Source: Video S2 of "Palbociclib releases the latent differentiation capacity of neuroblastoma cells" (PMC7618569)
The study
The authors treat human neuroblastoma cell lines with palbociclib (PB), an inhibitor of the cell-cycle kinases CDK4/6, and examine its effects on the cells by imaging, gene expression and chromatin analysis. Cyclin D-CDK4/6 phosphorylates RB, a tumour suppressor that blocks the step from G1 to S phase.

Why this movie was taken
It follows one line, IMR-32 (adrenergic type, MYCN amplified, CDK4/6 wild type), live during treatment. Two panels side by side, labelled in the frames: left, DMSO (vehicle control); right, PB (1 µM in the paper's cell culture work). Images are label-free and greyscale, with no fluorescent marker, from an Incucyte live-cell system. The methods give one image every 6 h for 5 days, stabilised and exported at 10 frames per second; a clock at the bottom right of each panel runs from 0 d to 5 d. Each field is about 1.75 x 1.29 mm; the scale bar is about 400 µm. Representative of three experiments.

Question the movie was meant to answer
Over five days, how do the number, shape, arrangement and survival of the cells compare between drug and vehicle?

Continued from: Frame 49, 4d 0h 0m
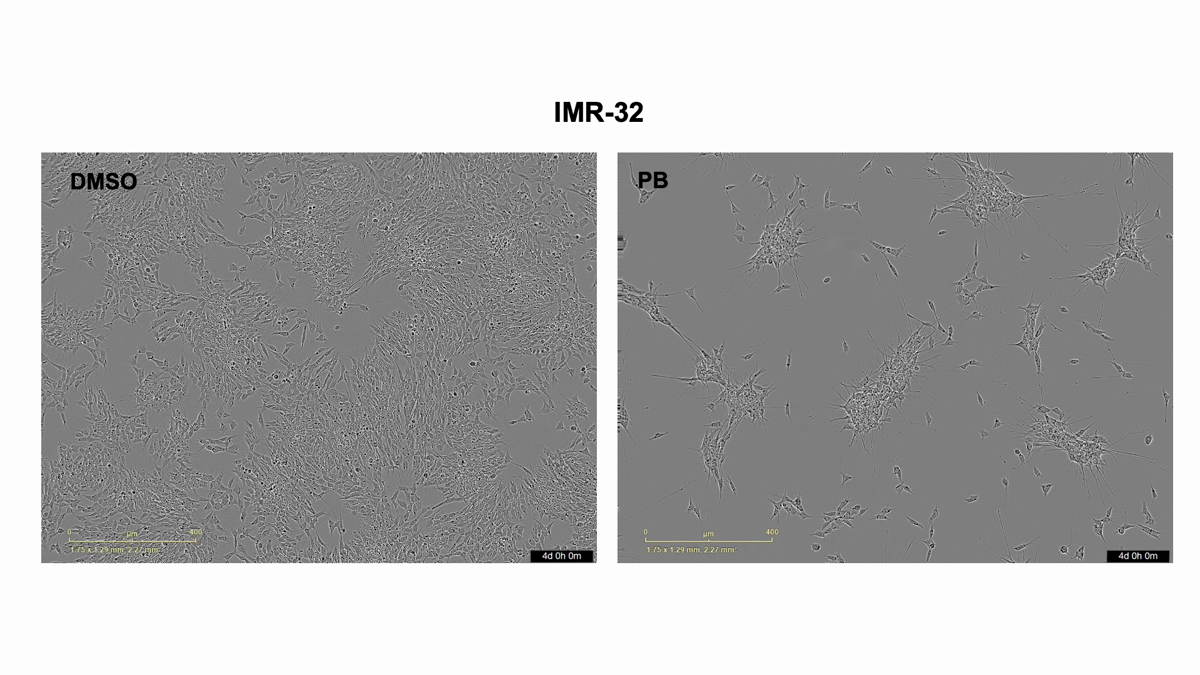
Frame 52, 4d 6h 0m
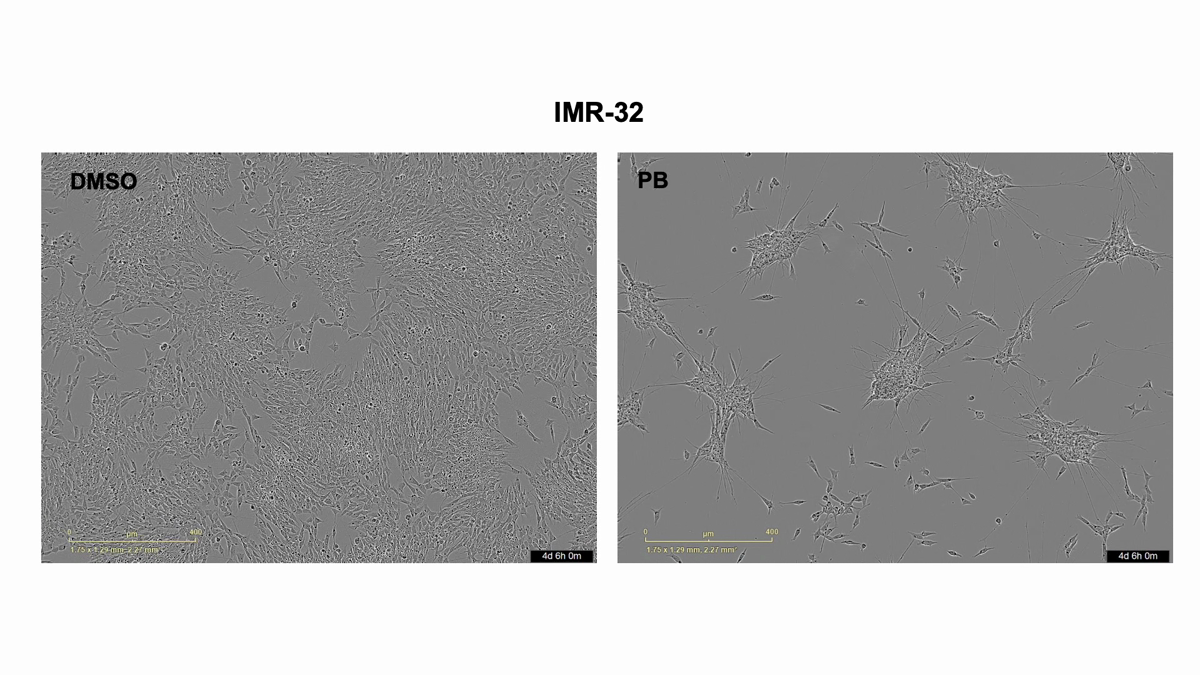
PB cells keep contracting into fewer, denser nodes, and some of their processes now look durable. The central cord shortens into a compact mass, the two touching islands near the right edge fuse into a star, and the left-hand pair merges more fully, with parallel strands of cells tying it to the cluster below. Adhesion and pulling can do this without division, so sustained G1 arrest still fits.

The rightward process of the top cluster keeps the path it had at 4d 0h but spans about 310 µm instead of 250. Its base has drawn back a little while its far end has advanced, reaching the fringe of another cluster that is just coming into view at the upper right corner. Advance of the far end is hard to explain by retraction and favours neurite-like outgrowth. A fine strand also still runs from the left-hand group to the central mass, as at 4d 0h, although both ends have moved. Straight strands between the right-edge star and its neighbours could instead be tethers under tension, and no neuronal marker is available.

DMSO cells fill more of the lower-left gaps, consistent with continued division and spreading, though bare patches remain. PB shows no surge of debris.

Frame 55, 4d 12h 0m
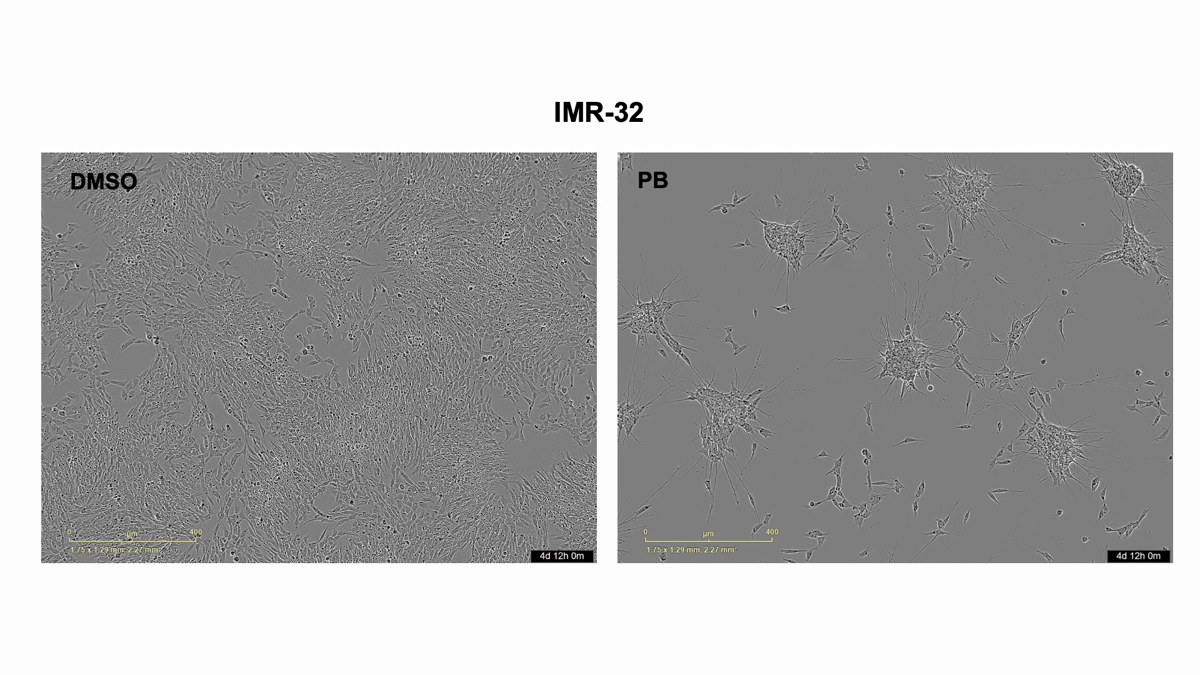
PB cells keep contracting into rounder nodes. The central cluster pulls in its upper-right extension, leaving a chain of small cells beside it, and becomes a compact mass ringed by fine processes; the upper-left cluster also tightens. A dense, smooth-edged mass has moved into view at the upper right corner, the most rounded so far. Adhesion and tension can do this without division.

The central cluster's leftward process now reaches about 150 µm, over substrate that looked bare 6 h ago, although the cluster has barely retreated on that side. Retraction would not easily produce that, so it favours active neurite-like outgrowth. Just below it, the separate strand to the left-hand group persists. Some other long processes look beaded, like neurite varicosities, though beading can also mark degeneration. The thick part of the top cluster's rightward process is shorter, but a faint strand carries on to the corner mass, so that connection also persists. Another process, pointing down and right, keeps a similar path and meets a spindle cell, which in turn is linked to the right-edge star.

DMSO cells encroach further on the central gap, consistent with division plus migration. PB shows few rounded cells; one adjacent pair could be a division or dying cells, so arrest may not be complete.

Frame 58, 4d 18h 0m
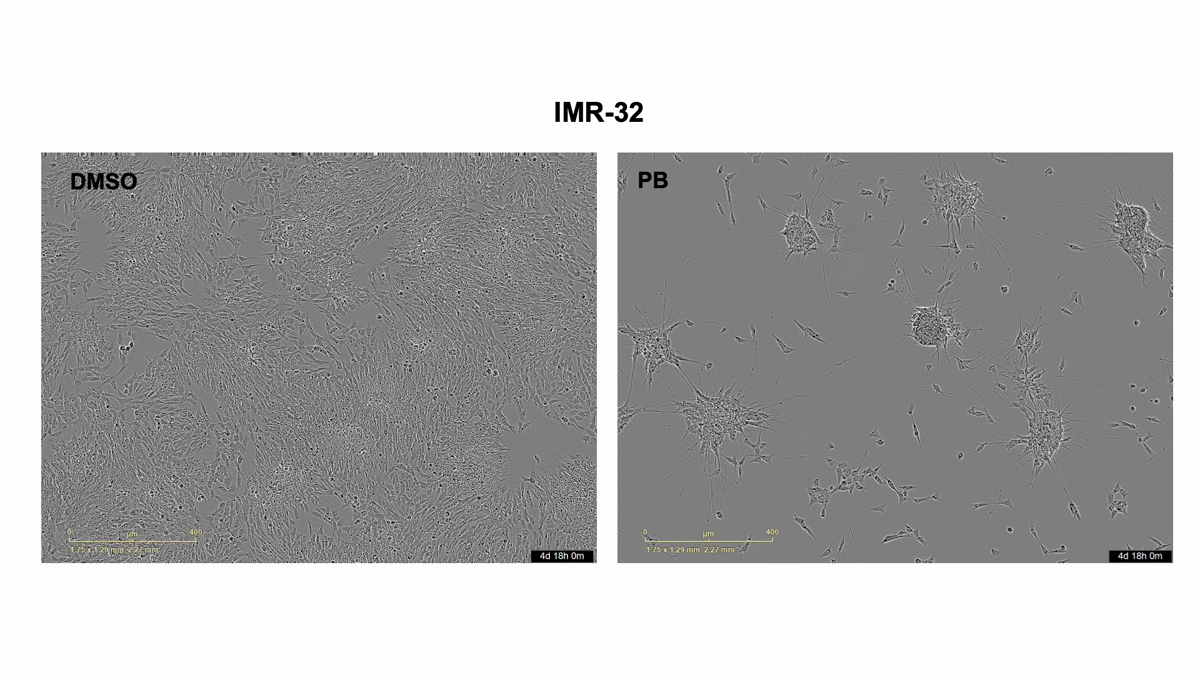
PB cells fuse further into rounded masses. The two clusters at upper right become one, and the central cluster tightens into a nearly spherical mass that has moved about 140 µm up and to the right, taking in neighbouring chain cells. The group beside it instead joins the lower-right cluster through a loose column. Adhesion and contraction probably now outweigh attachment to the substrate, with no extra cells required.

The links between clusters survive these movements. The process from the top cluster to a spindle cell keeps its course over roughly 300 µm, and that cell also contacts the fused cluster, so it sits along a bridge between the two. A pair of straight, fine strands above it joins the same clusters directly. The central cluster's free leftward process is gone, but the beaded strand to the left-hand group remains and has lengthened from about 330 µm to nearly 500 µm as the central cluster moved away. Stretching, towed growth or both could do this; survival at that length fits neurite-like connections better than brief retraction fibres, without proving it.

DMSO cells narrow the remaining upper and central gaps into a nearly continuous aligned sheet, consistent with continued division and spreading. PB shows no surge of debris, so sustained arrest still explains the difference better than death.

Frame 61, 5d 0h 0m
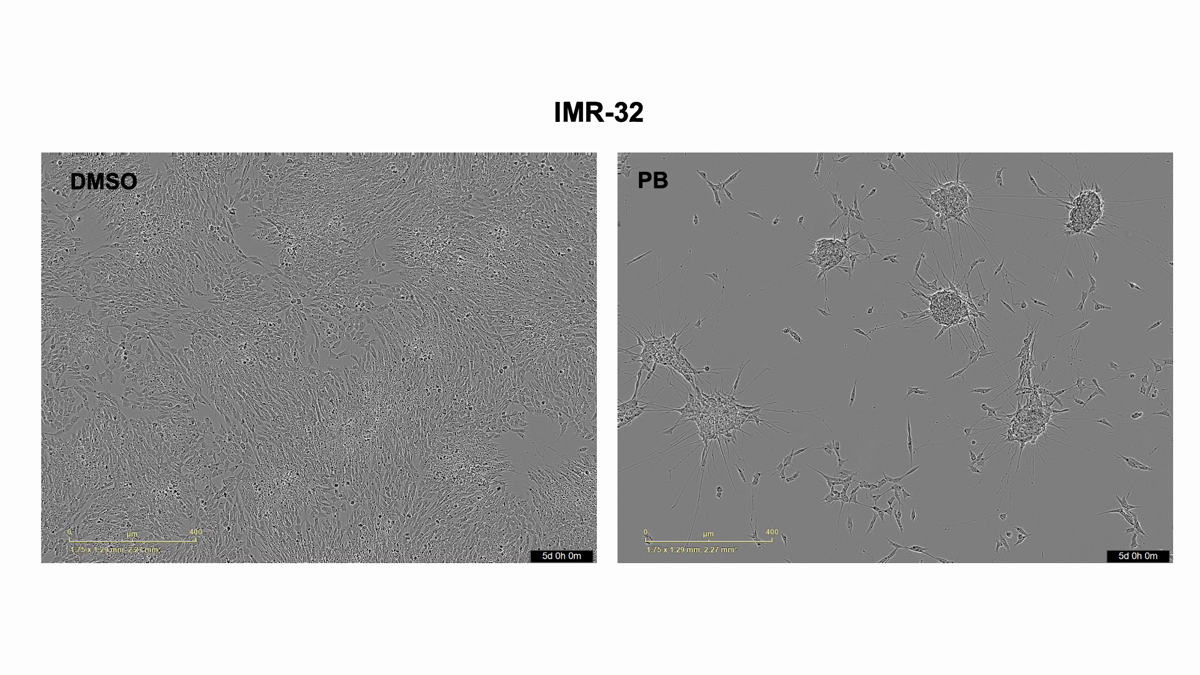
PB cells keep rounding into dense masses while several clusters move towards one another. The upper-right cluster smooths into a near-oval and shifts about 150 µm towards the top one, and the upper-left and central clusters also converge. Because the left-hand clusters barely move, this is real migration or pulling. Two straight strands still join the top and upper-right clusters and have shortened from about 420 to 320 µm, as expected if they bear tension, though cell crawling could shorten them too. Cell-cell adhesion and contraction probably drive the rounding, as in other cohesive aggregates. The lower-right column tightens into a cord, and cells thicken the bridge between the left clusters.

Fine processes still radiate in many directions. The spindle cell on one of the top cluster's strands can no longer be identified, but the faint strand from the lower-left cluster to the central one remains. Links between clusters are therefore durable while many free-ended processes change, consistent with neuronal differentiation but needing markers to confirm.

DMSO cells now form an almost continuous sheet over about 94% of the field, against about 24% for PB. PB cells are far sparser yet largely attached, without a surge of debris, so mostly sustained G1 arrest fits better than widespread death, though thick clusters prevent exact counting and some division may persist.

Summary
IMR-32 neuroblasts cycle when cyclin D-CDK4/6 inactivates RB; palbociclib should keep RB active and hold them in G1. In other work, 24 h of palbociclib arrested neuroblastoma lines in G1 and lowered E2F target genes in IMR-32 (PMC4518532). The movie shows the cellular outcome, not RB itself. Both populations start as sparse, motile islands and cover the same area, about 17% of the field, at 18 h. DMSO cells then pull ahead: their islands thicken, fuse by 2d 6h–3d 12h, and form an almost continuous sheet of aligned spindle cells by 5d, as division plus migration would produce. PB cells level off after the first day, so most have probably stopped or slowed cycling after committed cells finished dividing. They stay active: islands join into chains by 2d 6h, thicken into cords by 3d 12h, contract into dense nodes by 4d 6h, and mostly round up by 5d. Adhesion and contractility probably drive this. From 1d 12h, and prominently from 3d 18h, clusters bear fine, neurite-like processes. Free-ended ones come and go, but strands joining two clusters can last 18 h or more.

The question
The movie answers partly. It is clear on relative extent and arrangement: from similar starts, DMSO cells go from about 12% to 94% of the field, while PB cells go from 14% to 17% by 1d, stay there until 2d 6h, reach 23% by 3d 6h and then change little. That later PB rise could be residual division, cells entering the field, or enlargement, since CDK4/6-arrested cells in other lines keep growing (PMC10912267); piling up in clusters also makes area an imperfect guide to number. On shape, DMSO cells become crowded, parallel spindles; PB clusters extend processes of 100–300 µm (4d 6h, 5d), consistent with neuronal differentiation but unproven, and crowding could hide similar processes in DMSO. IMR-32 does take on neuronal form and raise neuronal genes when palbociclib is combined with retinoic acid (PMC12676116). On survival, many PB cells remain attached without a surge of debris, so arrest or slowing explains the gap better than widespread death. Thick clusters, 6 h sampling and no death marker prevent exact measurement.

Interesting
1. PB cells gather into near-spherical aggregates by 5d, whereas DMSO islands spread even while sparse. In the companion movies, palbociclib-treated SH-SY5Y and SK-N-BE(2)C cells stay spread and do not round into such masses, so aggregation is not a general result of the drug. Arrested IMR-32 cells may gain cohesion or contractility, or lose substrate adhesion. The aggregation is clear, its cause uncertain. Test with cadherin or integrin perturbation, myosin inhibition, and density-matched DMSO cultures.

2. PB cells end in two states: clustered, and scattered as single cells or very small groups. These scattered units fall as islands gather, to about 35 at 2d 6h, then rise again to about 50 at 5d. They could have left clusters, arisen from residual division, or differ in state. I am moderately sure of the pattern, not its origin. Test with nuclear-labelled tracking, a FUCCI reporter, EdU, and adrenergic and mesenchymal markers.

3. Strands between PB islands precede their merging: a 100 µm strand from 1d 0h to 1d 18h, and another seen from 2d 6h on the left, are each followed by cells filling the path and the islands joining. Late strands lengthen or shorten as clusters move (4d 12h–5d) without being lost. They could be neurites that transmit tension and guide cells, or tethers drawn out between adhering cells. I favour a mixture with moderate confidence. Test with imaging every few minutes, βIII-tubulin and neurofilament staining, and laser cutting to measure recoil.

